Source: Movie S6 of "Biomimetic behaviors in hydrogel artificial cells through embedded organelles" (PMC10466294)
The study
The authors use microfluidics to make cell-sized alginate hydrogel particles ("artificial cells", about 125 µm across on average) carrying embedded modules such as magnetic particles, lipid vesicles or enzymes, and test what these modules do. The system is cell-free; no living cells are filmed.

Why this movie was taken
It tests communication between a hydrogel and vesicles outside it. The hydrogel holds the enzyme β-galactosidase (from E. coli) and magnetic particles, which look dark in brightfield; it contains no vesicles. The surrounding buffer contains POPC lipid vesicles (about 180 nm) loaded with FDG, a substrate that β-galactosidase can convert to the green fluorescent dye fluorescein. α-Hemolysin, a protein that forms pores in lipid membranes, was added at 100 ng/µL to open the vesicles. Green is fluorescence through a GFP filter on an inverted microscope. Single panel; the printed clock runs from 00:00:00 to 05:00:00 (h:min:s), 61 frames, so about 5 min apart if evenly spaced. Scale bar 20 µm.

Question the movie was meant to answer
Does green fluorescence change after the external vesicles are treated with α-hemolysin, and if so, when and where in the field?

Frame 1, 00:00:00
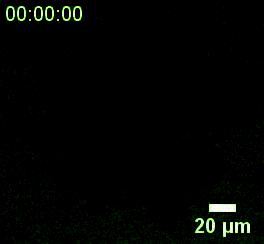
The system is a two-part chemical relay that separates a substrate from its enzyme. An alginate hydrogel holds β-galactosidase, a tetramer of roughly 465 kDa that should diffuse out far less readily than small molecules, along with magnetic particles. The surrounding POPC vesicles hold FDG, which is essentially non-fluorescent until β-galactosidase removes its two galactoses, via a weakly fluorescent intermediate, to give fluorescein. Intact membrane should largely keep FDG from the enzyme. α-Hemolysin is known to assemble into heptameric pores about 1.4 nm wide at their narrowest, enough to pass FDG. Released substrate could then diffuse into the gel and be cleaved there, so fluorescence would report the whole chain: pore formation, release, diffusion and catalysis.

At the start, the relay has produced almost no detectable fluorescein. The middle of the field is black, and only a trace of signal lies toward the periphery, mostly below and to the lower right. The dark middle is probably the hydrogel, whose outline cannot be seen without brightfield; the outer haze could be traces of free fluorescein or background in the buffer. Magnetic particles may also block some light, so darkness alone does not prove that the enzyme is idle. The test is whether signal rises, and whether it begins in the gel.

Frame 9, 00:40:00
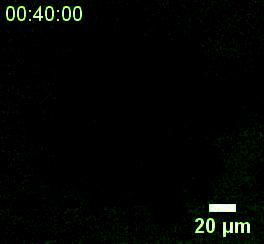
The relay has yielded very little detectable fluorescein in its first 40 min. The faint haze in the buffer dims mostly within the first 5 min, stays flat at the display's black level until about 20 min, then brightens from about 25 min, most clearly to the lower right. The early dimming probably reflects settling, bleaching or lamp drift rather than chemistry. By 40 min the haze is at or only a little above its starting level, so it may be early product or just background drift. The presumed gel stays black.

Diffusion is unlikely to explain the delay, because molecules as small as FDG should cross a gel this size in seconds to tens of seconds. Slow pore assembly, limited FDG release, or the two-step cleavage and dilution of product into the buffer are likelier causes; the black display floor may also hide the first traces where the field is darkest.

My earlier test of whether signal begins in the gel was too strict: fluorescein made there would escape just as quickly, and magnetic particles could hide what remains. Faint signal outside therefore does not locate the reaction, and leaked enzyme is also possible.

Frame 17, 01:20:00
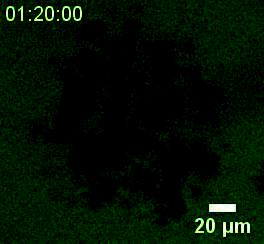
The relay is now accumulating fluorescein: signal rises slightly by 55 min, is clear by 1 h, and climbs through 1 h 20 min all around the dark middle. This sustained rise makes drift an unlikely explanation for the weak signal at 40 min. It fits FDG leaving the vesicles and β-galactosidase cleaving it, although without a no-pore control the movie cannot exclude passive leakage.

No bright rim surrounds the gel, as expected if fluorescein spreads hundreds of micrometres within 5 min. The stronger signal at lower right may reflect uneven illumination or product from neighbouring gels.

I earlier treated the black middle as the gel itself; its ragged lobes, with faint signal appearing in the gaps, now suggest clumped magnetic particles blocking light across a gel roughly 120 µm wide. Fluorescein may therefore be present inside too, but the gaps could also show dye above or below, so the reaction site remains unresolved.

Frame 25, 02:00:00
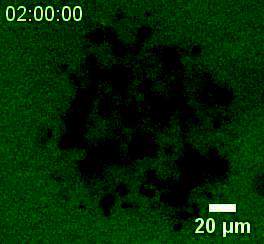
The relay keeps producing fluorescein without a plateau, so β-galactosidase is still active and FDG is still reaching it. Signal in the buffer more than doubles over the interval, but not evenly: it rises fastest between 1 h 35 and 1 h 50 min, at about twice the earlier rate, then slows again by 2 h. FDG release building up as pores form could contribute to the fast step. However, it begins just as the particle clumps shift together by about 7 µm, the largest movement so far, and small clumps sharpen. Refocusing, a change in illumination or stirring of the buffer could therefore explain part of it.

The left side now nearly matches the right. Mixing of product through the buffer would do this, but the lower-right haze was already present at clock zero, so a fixed background there, increasingly outweighed by dye, would also fit.

Fluorescein signal also fills the gaps between the dark clumps, which strengthens the reading of them as magnetic particles within a dye-permeable gel. The gaps stay dimmer than the buffer, probably because particles above and below block light, though negatively charged alginate might also partly exclude anionic fluorescein. The common shift means gel movement or refocusing explains part of the change in the gaps. The reaction site remains unresolved.

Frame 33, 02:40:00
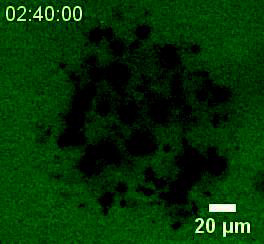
Fluorescein is still accumulating, but the relay now appears to run more slowly. Signal in the buffer gains only about a quarter over these 40 min, at less than half the rate of the previous 40, and it creeps up most slowly after about 2 h 20 min. The slowing is seen on all sides of the gel. It could mean that the easily opened vesicles have released their FDG, or that substrate reaches β-galactosidase less quickly; an optical change cannot be excluded, because brightness had jumped with the clump movement before 2 h. There is no plateau, so neither substrate nor enzyme need be exhausted. Slow catalysis could keep the curve rising, since β-galactosidase is known to cleave FDG much more slowly than common substrates such as ONPG.

The gaps between the particle clumps brighten along with the buffer, most clearly in the lower half of the gel. The clumps drift together by only about 2 µm and keep their arrangement, so movement explains less of this gain than before, and more dye within or around the gel explains more. Their stable arrangement also suggests that the alginate network remains intact and holds them.

The left side now at least matches the lower right, as it nearly did at 2 h. With no rim or gradient of brighter dye around the gel, the reaction site remains unresolved.

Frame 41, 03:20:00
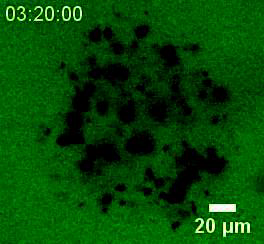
Β-Galactosidase is still turning released FDG into fluorescein at 3 h 20 min, and accumulation has picked up again: signal climbs steadily in the buffer at more than twice the rate of the previous 40 min. The slowing before 2 h 40 min was therefore temporary, which argues against FDG running out or the enzyme failing then. More vesicles acquiring pores could restore the supply, but an optical drift that masked a steady reaction would look the same. Continued pore-mediated leakage from many vesicles and slow cleavage of FDG already released remain equally possible.

The magnetic clumps appear to shrink and separate, notably along the left edge of the gel, but their centres hardly move. They are probably not dispersing: rising fluorescein lifts their partly shaded margins above the display's black level, perhaps helped by slight refocusing.

The brightest lower gaps reach about three-quarters of the buffer's brightness, which weakens my earlier suggestion that alginate's negative charge strongly excludes fluorescein. The upper gaps are only about half as bright as the buffer but are gaining on it; dense particles probably shade them. Dye therefore probably permeates the gel, but without a gradient its presence there cannot show where it was made.

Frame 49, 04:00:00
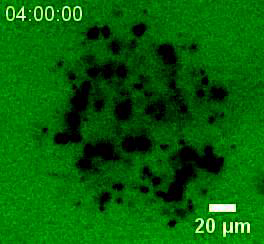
Β-Galactosidase is still converting released FDG to fluorescein at 4 h. Signal rises steadily throughout the buffer and the gaps between particle clumps, with no plateau to suggest exhausted substrate or enzyme. The delay before the weakly fluorescent intermediate builds up has probably passed, so continued FDG supply or slow cleavage more likely sets the pace.

The buffer shows no excess of dye next to the gel. It is instead somewhat dimmer beside the gel's right flank, by about a fifth, and toward the upper right, by about a tenth; shading or uneven illumination probably explains this. Fluorescein can spread about 2 mm in 40 min, so a single gel would probably lose most of its product beyond this field, and a strong local source might leave signal falling away from its surface. None is visible, so much of this dye has probably accumulated from many gels or in a confined volume, although enzyme leaked into the buffer would look similar.

The clumps drift together by about 2 µm, so the alginate still holds them in place. Several now resolve into rounded lobes as brighter dye and slight refocusing reveal their margins, supporting aggregation of smaller magnetic clusters rather than dispersal.

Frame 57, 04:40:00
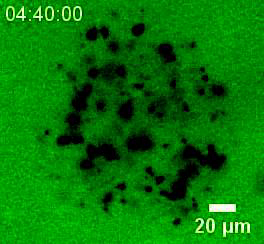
Β-Galactosidase is still making fluorescein at 4 h 40 min: signal rises gradually in the buffer and the gaps between particles, with no obvious plateau. α-Hemolysin pores are known to persist, and I estimate that one open pore would empty a 180 nm vesicle of freely dissolved FDG in about a second or less. The slow rise therefore probably reflects vesicles acquiring pores at different times, or slow cleavage of FDG already released, rather than slow leakage from each open vesicle.

The hydrogel also turns by a degree or two between 4 h and 4 h 05 min, then largely stays put. Particles on its upper side shift one way, those below the other, while opposite flanks rise and fall. Such coordinated rotation indicates that one coherent alginate gel carries the particles, and stage drift or refocusing alone would not produce it; a small fluid current or settling could. A slight accompanying tilt may explain why one upper clump fades. The reaction site remains unresolved.

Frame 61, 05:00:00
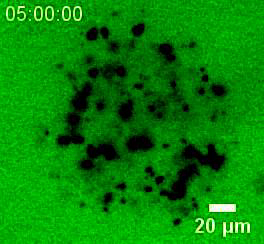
Β-Galactosidase is probably still converting FDG to fluorescein at 5 h, because signal keeps rising in the buffer and in the gaps between particle clumps. The gain over these 20 min is about a tenth, which is as fast as at any time in the previous two hours, so accumulation has not begun to level off when the movie ends. Neither FDG supply nor enzyme activity has visibly run down. The magnetic clumps keep their arrangement, so the alginate still holds them and the earlier rotation has not continued.

Overall, fluorescein appears after a lag, is clear by about 1 h, and then accumulates throughout the buffer to the end, with a fast step before 2 h and a slow stretch until about 2 h 40 min. Signal also emerges across the gel, where particles shade it. This fits the intended relay: α-hemolysin opens vesicles, FDG diffuses to the enzyme, and product spreads outward. Without controls lacking pores or enzyme in the gel, passive FDG leakage and escaped enzyme remain possible.

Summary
The system separates substrate from enzyme. POPC vesicles in the buffer hold non-fluorescent FDG, and an alginate hydrogel holds β-galactosidase and magnetic particles. α-Hemolysin pores should release FDG, which can diffuse into the gel and be cleaved in two steps to fluorescein; the product can diffuse out again.

Fluorescein was barely detectable at the start. A weak, ambiguous rise began at about 25-40 min and became clear by 1 h. Accumulation was fastest between 1 h 35 and 1 h 50 min, as the gel's particle clumps shifted by about 7 µm, then slowed to less than half its earlier rate until about 2 h 40 min. It then climbed nearly linearly to its highest level at 5 h, without a plateau, so production outpaced loss. Signal filled the buffer and emerged between the dark clumps, which are probably magnetic particles shading a dye-permeable gel. The clumps kept their arrangement apart from small common shifts and a rotation of a degree or two just after 4 h, so the alginate apparently stayed intact. Pore opening, FDG release and cleavage were inferred, not seen directly.

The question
Yes: fluorescence increases. The rise is uncertain at 40 min, clear by 1 h, obvious at 1 h 20 min and continues to 5 h. It appears throughout the buffer around the gel and later in the gaps between particle clumps, whose dense cores stay black; the 2 h 40 min, 4 h and 5 h frames show this best.

The movie answers whether, when and where signal changes clearly, but the cause only partly. It has no condition without α-hemolysin or without enzyme, and does not show when α-hemolysin was added relative to clock zero. It does not locate the reaction: there is no bright rim, and dye above or below the gel could fill the gaps.

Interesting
1. Fluorescein shows a lag, then a rise that is nearly linear after 2 h 40 min. Staggered pore formation or slow two-step FDG cleavage could set this pace. In the study's companion movie, calcein released from vesicles inside a gel by the same α-hemolysin dose also appears in the buffer only after about 1 h and is still rising at 5 h. No enzyme step is needed for that release, so the pore step alone could give such a curve, although there α-hemolysin must first enter the gel. I am confident of the lag, less so of its cause, and unsure whether the fast step and slow stretch around 2 h are chemical or optical. Varying α-hemolysin and enzyme doses separately, and giving free FDG to the gels, would distinguish them.

2. Fluorescein forms no visible halo around the gel. Product from many gels may mix through the buffer, or enzyme may have escaped. The companion movie, where the dye source is known to lie inside a gel, also shows an almost flat buffer outside it, so the missing halo is not evidence against a reaction in the gel. Similar alginate microgels are reported to have pores of about 5 nm and to exclude lipid vesicles (PMC12825382), which favours FDG diffusing in over vesicles entering, and probably retention of the large enzyme. I am fairly sure there is no strong gradient, but unsure which explanation holds. Assaying gel-free supernatant for activity, imaging one isolated gel confocally, and labelling the enzyme would help.

3. Gaps between particles stay dimmer than the buffer to the end: the brightest lower ones reach about four-fifths of it, the brightest upper ones about two-thirds. Shading by particles is likely, though partial exclusion of anionic fluorescein by alginate, or uneven lighting, could contribute. In the companion movie a gel with fewer particles is not dimmer than its buffer, although vesicles inside it add signal. I am moderately confident in shading. Confocal imaging of known fluorescein in gels with and without particles, at different salt concentrations, would test this.

